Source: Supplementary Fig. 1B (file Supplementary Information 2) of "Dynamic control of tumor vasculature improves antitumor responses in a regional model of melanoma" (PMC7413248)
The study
The authors give tumour-bearing mice an intravenous saline bolus (500 µl) followed by the vasoconstrictor phenylephrine (10 µg per dose), watch the tumour vessels by intravital microscopy, and test the approach with melphalan chemotherapy.

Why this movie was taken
It is an example of live imaging during this protocol. If the identification is right, it shows vessels of a CT26 colorectal tumour in a dorsal skin window chamber on an anaesthetised female BALB/c mouse, with the first phenylephrine dose. Brightness in the greyscale image is FITC-dextran, injected into the tail vein to mark vessels carrying blood. One field, 2.5× objective; labels include "Baseline" and "Post treatment". Playback is 2× real time; the printed clock (hours:minutes:seconds:hundredths) runs from 00:14:43:81 to 00:25:08:74, longer than continuous 2× playback would cover, so cuts are likely. No scale bar is given.

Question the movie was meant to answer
Does dye filling or blood flow in the tumour vessels change during the protocol, and if so where, when and in what way?

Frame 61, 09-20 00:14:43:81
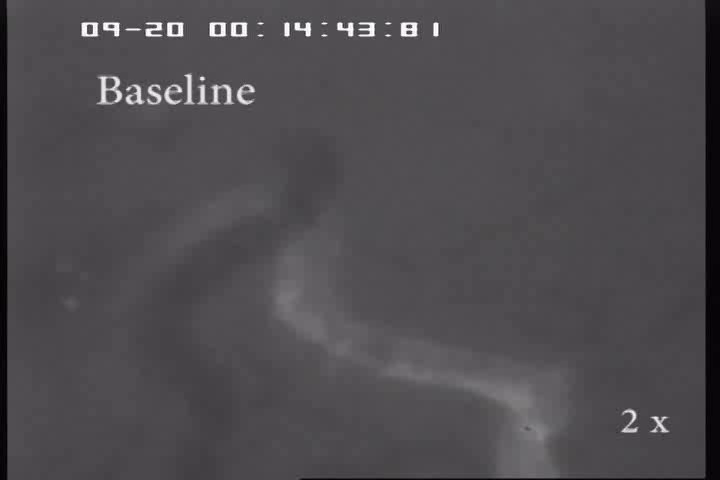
Tumour vessels like these are fed by the host's skin circulation, so their flow depends on the pressure drop across them and on their own resistance. In many tumours, new vessels are tortuous and leaky, with patchy smooth muscle and pericytes, and high tissue pressure can squeeze them, leaving some segments poorly perfused. Phenylephrine activates α1-adrenergic receptors on smooth muscle. Normal arterioles should constrict and raise arterial pressure, while poorly muscled tumour vessels may respond little and passively receive more blood. Constriction of the feeding arterioles could instead starve them. The saline adds circulating volume, and the practical stake is how much melphalan reaches the tumour.

At baseline, perfusion looks uneven. One winding vessel carries FITC-dextran, but the label is concentrated along one side of its lumen, probably because dye-rich and dye-poor plasma streams run side by side without mixing, as laminar flow allows. Beside it, a curved dark band ending in a darker patch is probably a vessel holding red cells that absorb light but little dye, bordered by a faintly labelled strip. Slow or absent inflow, or blood from a branch the dye has not reached, could explain this. The rest of the field shows no clear filled network, and one still cannot reveal flow speed or direction.

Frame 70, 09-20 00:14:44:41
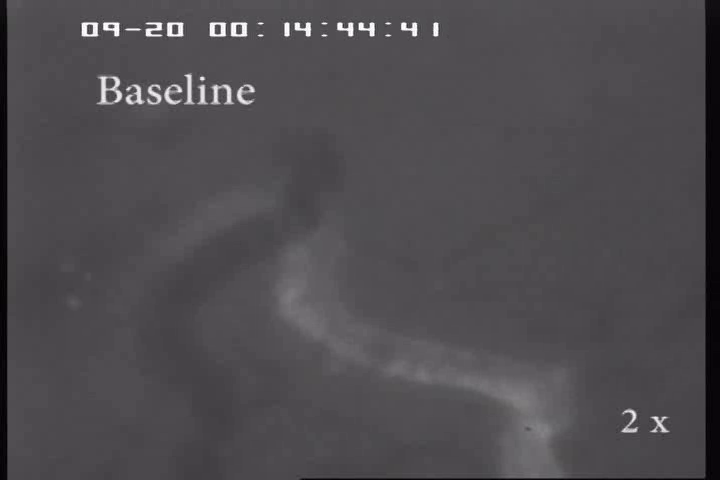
The tumour circulation holds its baseline pattern over this 0.6 s: the winding vessel stays labelled, and the neighbouring curved vessel gains no visible FITC-dextran. That is too short to tell slow inflow from none.

Within the labelled vessel, the dextran still favours the same side, so the asymmetry is not a momentary dye pulse. Stable side-by-side streams would do this, but so could a slow plasma layer along one wall, or dye held in or just outside a leaky wall. The bright strip becomes slightly more mottled and less sharply streaked along the middle stretch. Passing red cells displacing labelled plasma could produce this, which would mean blood is moving, but no patch can be followed far enough to give direction or speed, and slight blurring could contribute. The vessels and nearby bright specks shift together by a small amount, probably from breathing, so this is not a change in vessel calibre.

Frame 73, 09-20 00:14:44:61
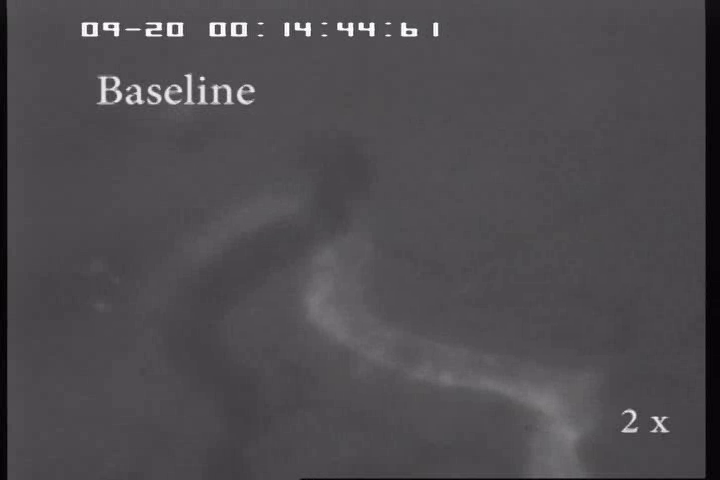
The tumour vessels show no change in filling over these 0.2 s. The tissue itself moves: both vessels and the neighbouring bright specks slide sideways together, by rather more than half the winding vessel's width, with the vessels' widths and bends preserved. Constriction or dilation would change calibre, so this is bulk motion of the skin or stage. A breath could do it, but a breath should carry the tissue back, and no return is seen within this step, so a stage or window shift is at least as likely.

Once that displacement is allowed for, the brighter FITC-dextran patches along the labelled vessel keep nearly the same places relative to its bend and walls. That does not count against moving blood: at a slow pace of a fraction of a vessel width per second, a patch would shift too little in 0.2 s to notice. The dark curved vessel still gains no visible label, so uneven filling persists at baseline, and flow speed and direction need a longer look.

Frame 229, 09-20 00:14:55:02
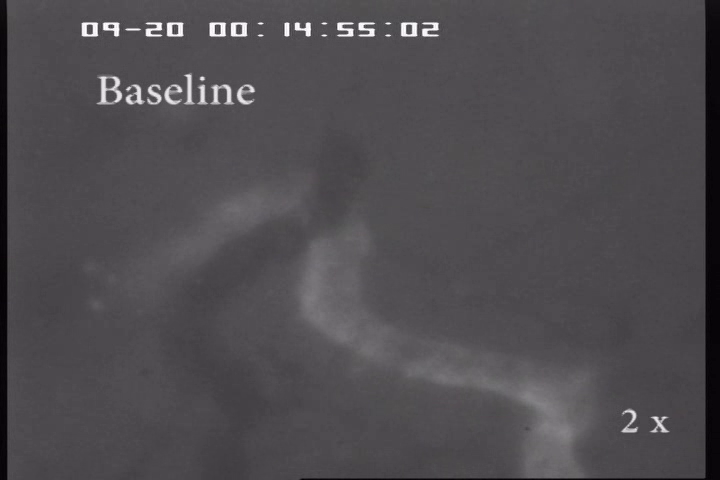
Blood is flowing through these vessels at baseline, before any treatment, and its direction can now be read. In the winding vessel, patches of FITC-dextran and darker blood travel toward the dark patch at a steady pace of about 0.3 vessel widths per second throughout the 10 s. In the strip, fainter patches travel away from the dark patch at nearly the same pace. Labelled plasma therefore probably runs from the winding vessel, beneath or through the dark patch, into the strip, although the crossing itself is hidden. The darker patches are probably red cells displacing labelled plasma.

The strip also gradually brightens and becomes traceable farther from the dark patch, and label spreads more evenly across the winding vessel near its upper bend, with no clear change in calibre. Continuing dye arrival and mixing explain both. Such slow transport points to a low driving pressure or a high resistance.

The curved vessel remains dark while its neighbours carry label, and the dark patch is probably the same unlabelled blood pooled where the vessels meet. Filling is still progressing, so later brightening cannot automatically be credited to treatment.

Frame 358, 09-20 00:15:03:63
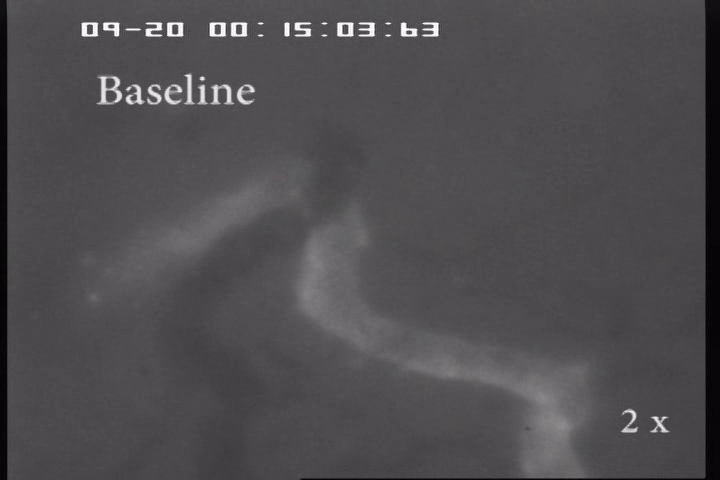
FITC-labelled plasma keeps moving from the winding vessel into the strip beside the dark curved vessel, so this tumour branch is still filling slowly at baseline. Patches still run along the winding vessel toward the dark patch at about 0.3 vessel widths per second, and along the strip away from it a little more slowly. Over about 8.6 s, label builds up progressively at the strip's far end, until it is traceable almost to the small bright specks. The fill therefore spreads downstream, in the direction the patches travel. In healthy microvessels blood usually covers a vessel width in well under a second, so low driving pressure or high resistance is probable.

The winding vessel keeps its calibre and its pace, and looks smoother at the end, perhaps from mixing or slight blur. The skin jogs slightly about every 1.2 s and returns at once, which is probably breathing at roughly 50 breaths per minute.

The curved vessel remains dark, so delivery is still uneven. Blood lacking dye may be moving inside it unseen, because nothing in the dark lumen can be followed.

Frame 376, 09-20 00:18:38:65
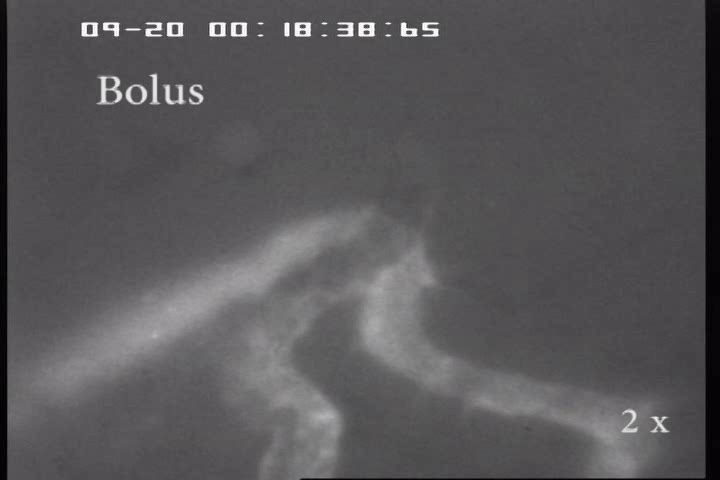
The curved vessel has gone from dark to carrying FITC-dextran, so this tumour segment was open but poorly supplied with labelled plasma, not permanently blocked. The neighbouring strip is now about 2.4 times as bright above the tissue, and filled well past the bright speck that marked its faint end at baseline. The winding vessel also brightens, by about 1.8 times at its upper bend and 1.4 times farther down, while the tissue between vessels hardly changes. Dye content has therefore risen in every visible vessel, most strikingly where there was none; a simple shift in overall brightness does not explain that.

The saline bolus probably raised venous return and arterial pressure enough to push plasma into high-resistance branches, and thinner blood would also help. Saline alone should dilute the dye. However, the strip was already filling and about 3.5 minutes are unseen, so continued slow inflow or extra dye could contribute.

The curved vessel's mottled label suggests red cells mixed with plasma, and its upper stretch stays dimmer. Faint label now bridges toward the winding vessel where the dark patch has faded, supporting a connection, though overlap is possible. No phenylephrine effect can be inferred.

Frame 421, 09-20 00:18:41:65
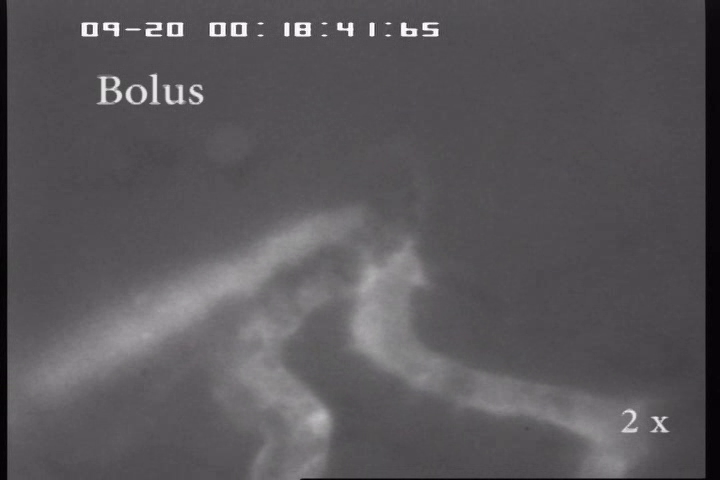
The newly labelled curved vessel carries blood slowly toward its meeting place with the other two. Bright and dark patches, probably plasma and clumped red cells, creep up it together at only about 0.1 of its width per second, so in 3 s they advance about a quarter of a width. Its upper stretch also changes from hazy label to distinct patches over roughly the first 1.5 s, partly as these arrive and partly, perhaps, through focus.

The winding vessel runs faster, toward the same place, at about half its width per second compared with about 0.3 at baseline. That fits a greater driving pressure or thinner blood after the saline, although the 3.5 unseen minutes leave other causes open. Two vessels meeting here therefore move at very different speeds.

FITC-dextran also brightens along the winding vessel's upper margin, where the faint bridge meets it; a junction and an overlap both remain possible. The bright spot at the curved vessel's lower bend persists, and could be a slow pocket against the outer wall.

The strip stays filled and calibres hold. The skin jogs and returns about every 1.3 s, as breathing would make it; the final sideways shift is different in direction.

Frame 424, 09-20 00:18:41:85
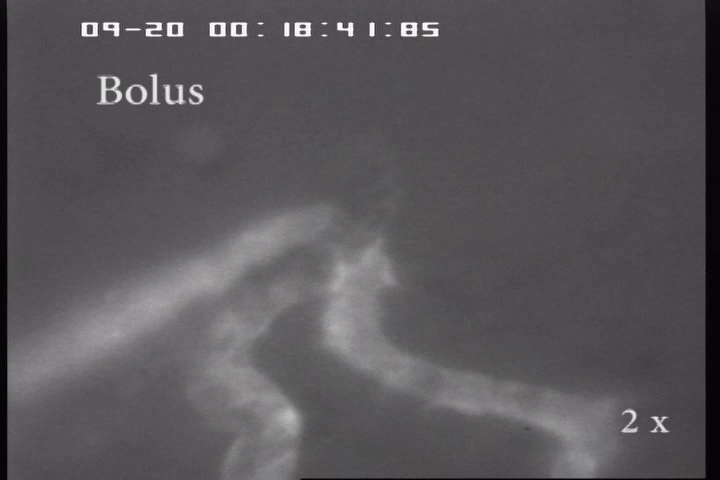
The tumour circulation shows no new filling over these 0.2 s; the tissue carrying it is what moves. The strip, the curved vessel, the winding vessel and the faint speck above them all slide sideways together by nearly the same distance, about half a vessel width, while keeping their widths, bends and spacing. The breathing jogs of the last 3 s were several times smaller, ran in a different direction and returned at once. This larger sideways step resembles the one at baseline, which did not reverse, so a stage, window or body shift is likelier than a breath. Vasoconstriction would narrow vessels, and none narrows.

Allowing for the shift, the FITC-dextran patches in the curved vessel, including the bright spot at its lower bend, stay in place but look slightly softer, probably motion blur. At the creeping pace already seen there, blood would advance only a fiftieth of a vessel width in this time, so the apparent stillness does not mean stagnation.

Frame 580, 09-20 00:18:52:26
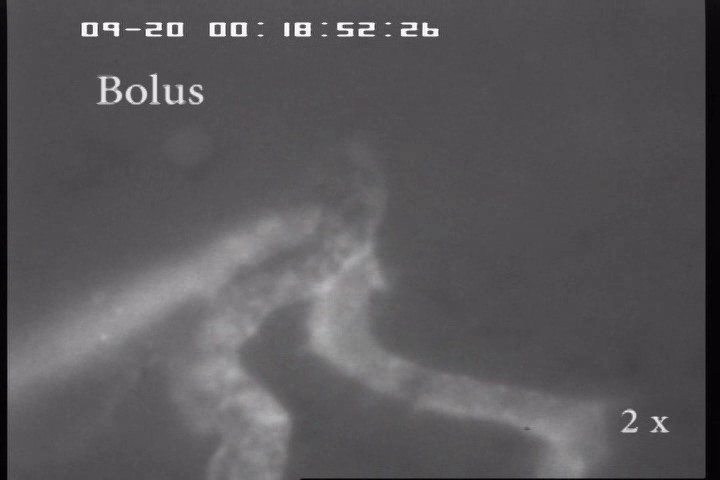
Labelled blood creeps up the curved vessel and is now filling its upper stretch and the meeting place beyond, so perfusion here is still changing during the bolus. Its bright and dark patches, probably plasma among red cells, can be followed toward the junction at about 0.1 vessel widths per second. Over about 10 s that carries label more than one vessel width, enough to explain why mottled label now runs up to the winding vessel. Beyond the junction, a faint rising branch becomes easier to trace as the same slow blood enters it.

The winding vessel stays several times faster, at about half its width per second toward the meeting place. The strip carries patches away at a comparable pace. The strip therefore probably drains mainly the winding vessel's stream, which must pass under or through the slow blood at the junction. A bright seam remains where the curved and winding vessels meet, and could be an overlapping wall.

The bright spot at the lower bend persists for most of the interval, then spreads out, which argues against permanently trapped dye. Small specks sharpen too, so focus contributes. Calibres hold.

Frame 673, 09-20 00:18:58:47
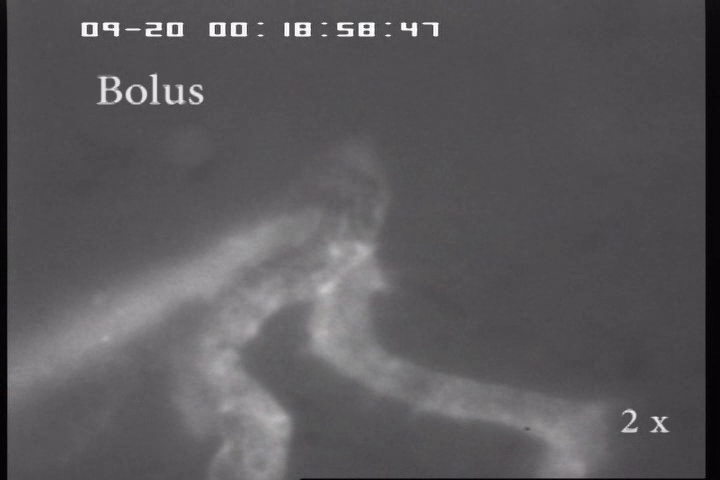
The curved vessel keeps delivering labelled blood slowly into the meeting place, and the FITC-dextran gathering there is its leading edge. Patches advance up the curved vessel at about 0.1 vessel widths per second. Just above the seam, small bright patches appear over the first 2 s, merge into a brighter cluster by about 3 s, then change shape and persist. The slow stream then bends round the top of the meeting place toward the strip, still faintly labelled because it displaces blood that lacked dye.

The winding vessel continues toward the same place at about half its width per second, and the strip carries label away. The seam keeps its place while patches move on both sides at different speeds, so a wall or overlapping edge is likelier than a moving plasma stream: the winding vessel probably passes beneath the slow blood before its plasma emerges in the strip.

In the curved vessel, label comes to favour the inner wall while the outer side of the lower bend fades, so delivery across the lumen remains uneven. The strip dims slightly toward the junction; dilution by less-labelled blood is possible, as is focus drift. No vessel clearly narrows or widens.

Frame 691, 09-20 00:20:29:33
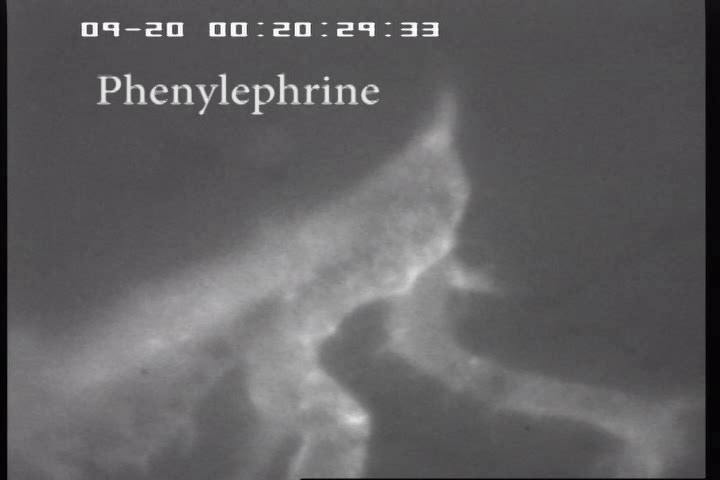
Labelled plasma now fills the broad meeting place of the strip and the curved vessel, so the tumour gains filling in a segment that was only partly labelled during the bolus. FITC-dextran joins the two across their former dark gap and reaches a tapering tip beyond them. The faint rising branch I described was therefore probably one edge of this wider chamber. Mottled label also appears beneath the strip, though a large sideways field shift exposes some new tissue there.

The curved vessel was already bringing labelled blood into this space before the cut, and at that pace 91 unseen seconds would be ample to fill the chamber, so the filling alone need not be a drug effect. Phenylephrine could add to it by constricting host arterioles and raising the pressure that feeds poorly muscled tumour vessels; extra dye or refocusing could also contribute. Calibres broadly hold, giving no sign of local constriction. The strip and curved vessel brighten while the winding vessel stays about as bright as before, so the gain is not uniform. The seam now forms a continuous rim along the chamber's wall, making overlap with the winding vessel likelier. One still cannot show speed.

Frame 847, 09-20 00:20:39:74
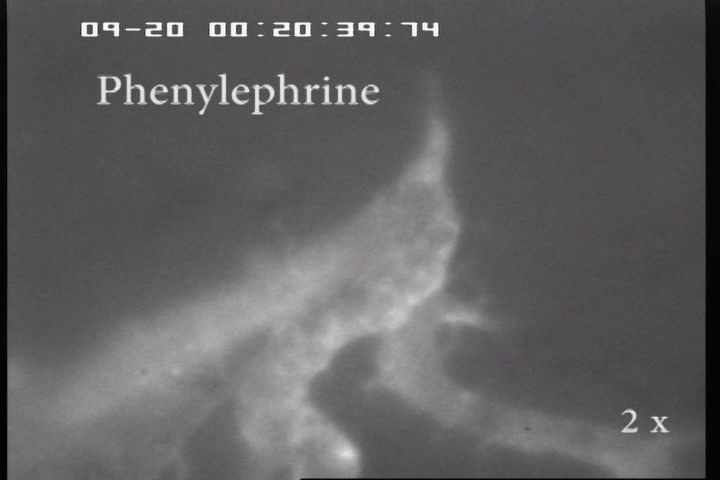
The curved vessel's flow fails during this phenylephrine view. At first its mottled blood still creeps into the chamber and round toward the strip at about 0.1 vessel widths per second. It slows steadily, comes to a standstill about 8 to 9 s into the view (near clock 00:20:38), and has just begun to drift backward by the end. The winding vessel meanwhile runs toward the chamber at about one width per second, roughly twice its bolus pace, and the strip still carries label away.

The likely reason is competition at a shared outlet: as the winding vessel delivers more, pressure at the confluence rises until it matches the pressure feeding the curved vessel. Phenylephrine could cause this by raising arterial pressure, by constricting the curved vessel's own feeder, or both; neither is seen. In rat tumours given another vasoconstrictor, angiotensin II, perfusion rose or fell with tumour size, attributed to different shares of constricting host vessels and passive tumour vessels [PMC2363484].

The darker lane in the chamber separates blood moving in opposite directions, up the curved side and down the strip, so it is probably a partition, tissue gap or slow turning zone. Label advances into the tapering tip in the last seconds. Calibres hold.

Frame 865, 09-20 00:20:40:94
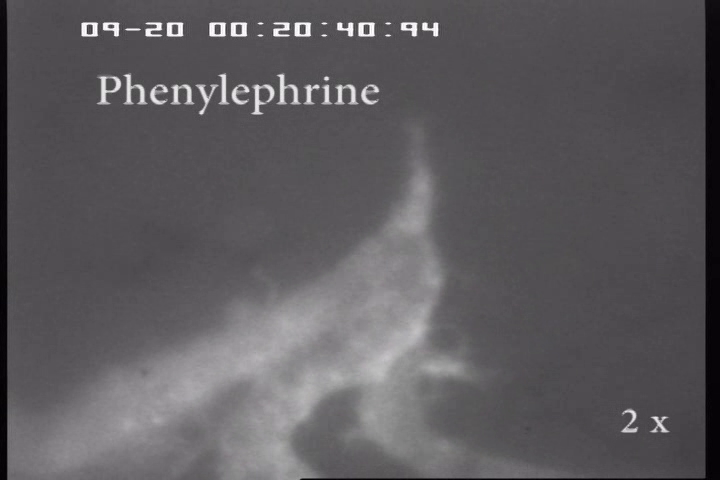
The curved vessel's flow has reversed. Measured against the vessel walls, the mottled blood in the chamber's curved side moves back down toward the curved vessel by about a sixth of that vessel's width in 1.2 s, faster than the barely perceptible drift just before. The push comes in hops while the skin itself is moving, so a body movement or deep breath squeezing the tissue probably adds to a reversal already under way.

The tissue's displacement is larger: the chamber, strip, curved vessel and winding vessel slide together by about one winding-vessel width, mostly in the last 0.4 s, with their calibres preserved. That is several times a normal breathing jog, and it does not reverse here, so a larger body movement or stage move is as plausible as a breath. It carries the curved vessel's lower bend and much of the winding vessel out of view, which is not a perfusion loss.

Filling is otherwise unchanged. The label in the tapering tip reaches about as far beyond the chamber as before, and the darker lane and beaded rim persist, though motion blur softens them.

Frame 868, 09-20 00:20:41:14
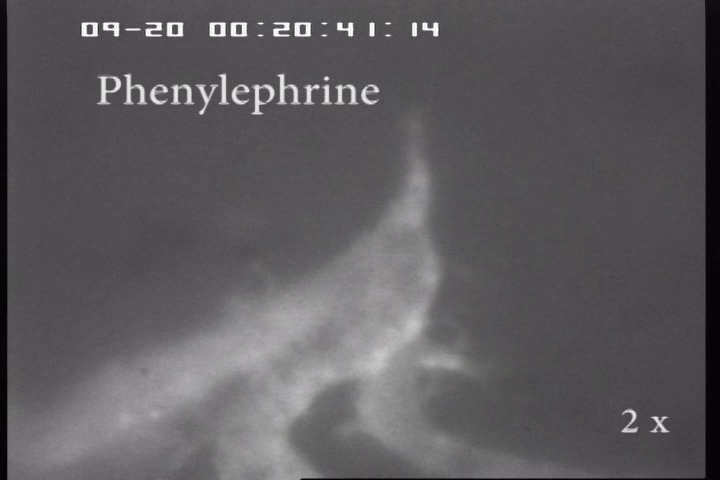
The tumour vessels gain no new filling over these 0.2 s. The skin moves back a little: the tapering tip, chamber, rim and winding vessel all shift together by a small fraction of a vessel width, bringing slightly more of the lower vessels back into view. This partly reverses the slide that had carried them out, so a deep breath, body movement or tissue recoil now looks somewhat likelier than a stage move, though a small stage adjustment could do the same.

Allowing for that shift, the brighter FITC-dextran patches along the rim and the darker lane stay in nearly the same places, while the mottled blood on the chamber's curved side edges farther back toward the curved vessel, by about a twentieth of its width. That continues the reversal, but a step this small is near the limit of what can be told in 0.2 s. Finer mottling softens while specks along the strip stand out a little more, through blur or focus. Calibres hold, giving no sign of local phenylephrine constriction.

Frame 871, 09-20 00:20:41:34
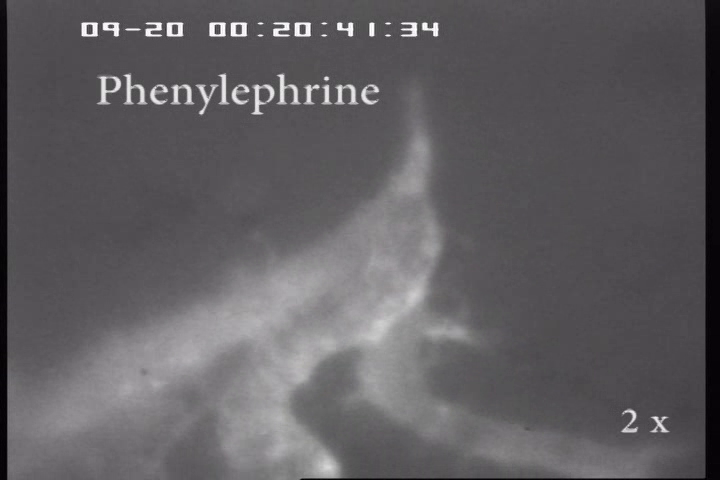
The tumour vessels gain no visible filling over these 0.2 s; the skin carrying them continues its return. The tapering tip, chamber, winding vessel and the short bright segment beside it move back together by roughly half a vessel width, much farther than in the previous 0.2 s, with calibres and spacing preserved. This brings more of the curved and winding vessels into view, including a bright FITC-dextran patch along the curved vessel's wall facing the winding vessel, so that is re-exposure, not recruitment. A slide followed by a quick return makes a deep breath or body movement likelier, though a stage adjustment remains possible.

Allowing for the shift, label reaches no farther along the tip, and the darker lane and bright rim persist. The blood on the chamber's curved side hardly moves relative to the walls in this step, so the faster backward push coincided with the downward slide and its turning point. Fine mottling in the upper chamber looks crisper, through reduced blur. Phenylephrine produces no visible local constriction.

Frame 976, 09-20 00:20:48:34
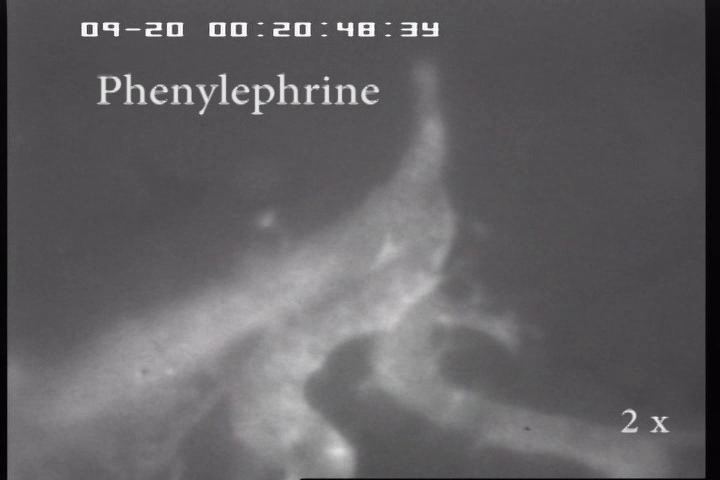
The curved vessel keeps flowing backward, slowly, over these 7 s. Its mottled blood moves out of the chamber at only a few hundredths of its width per second, a quarter to a third of a width in all. The strip still carries label away from the chamber, and label creeps outward along the tapering tip by about half a winding-vessel width. Blood therefore leaves the chamber by three routes at once, and the only visible inflow is the winding vessel, running at about one width per second. That strongly favours a true junction with the winding vessel rather than mere overlap, though a hidden feeder beneath remains possible.

The short segment beside the winding vessel lengthens into a curved, forked branch within about 3.5 s, then holds, and a faint loop appears above it. Raised pressure could open such a path, but the isolated speck across the strip also brightens and the tissue tilts slightly, so a focus shift may reveal vessels already filled.

A small wedge of FITC-dextran appears at the end of the dark lane and keeps its place, probably a slow pocket or a fixed structure. Breaths now come about every 1.5 s rather than 1.2 s. Calibres hold.

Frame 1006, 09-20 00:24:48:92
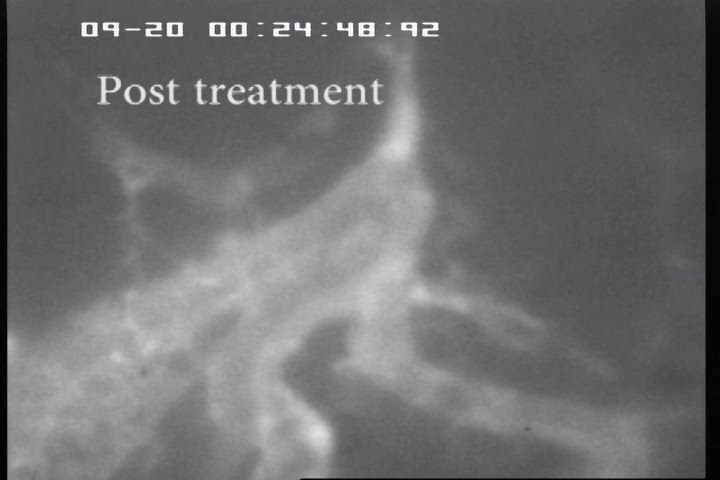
Labelled plasma now reaches a much finer tumour network, the strongest gain in visible vessels so far. Filling does not change in the last second of the phenylephrine view, so the gain belongs to the four unseen minutes before "Post treatment". Thin vessels join at a node across the strip, and the formerly isolated speck appears to lie on one of them. FITC-dextran also brightens the tapering tip up to a fork and extends the side branch.

Pressure sustained after phenylephrine could have opened these high-resistance paths, but relaxation of host arterioles as the drug wore off, extra dye or a deeper focus could also explain it. The tissue between vessels is brighter too, by nearly as much as most of the main vessels gain, while the movie's black border is unchanged. A stronger lamp or camera gain, deeper labelled vessels or dextran leaking into tissue could all do this, so brightness alone overstates the gain; the sharp new vessels are the firmer evidence.

The strip turns coarsely mottled, from red cells within it or fine vessels lying over it. The dark lane, wedge and rim are not seen, and the chamber now runs smoothly into the winding vessel. Main calibres broadly hold, and one new frame shows no flow.

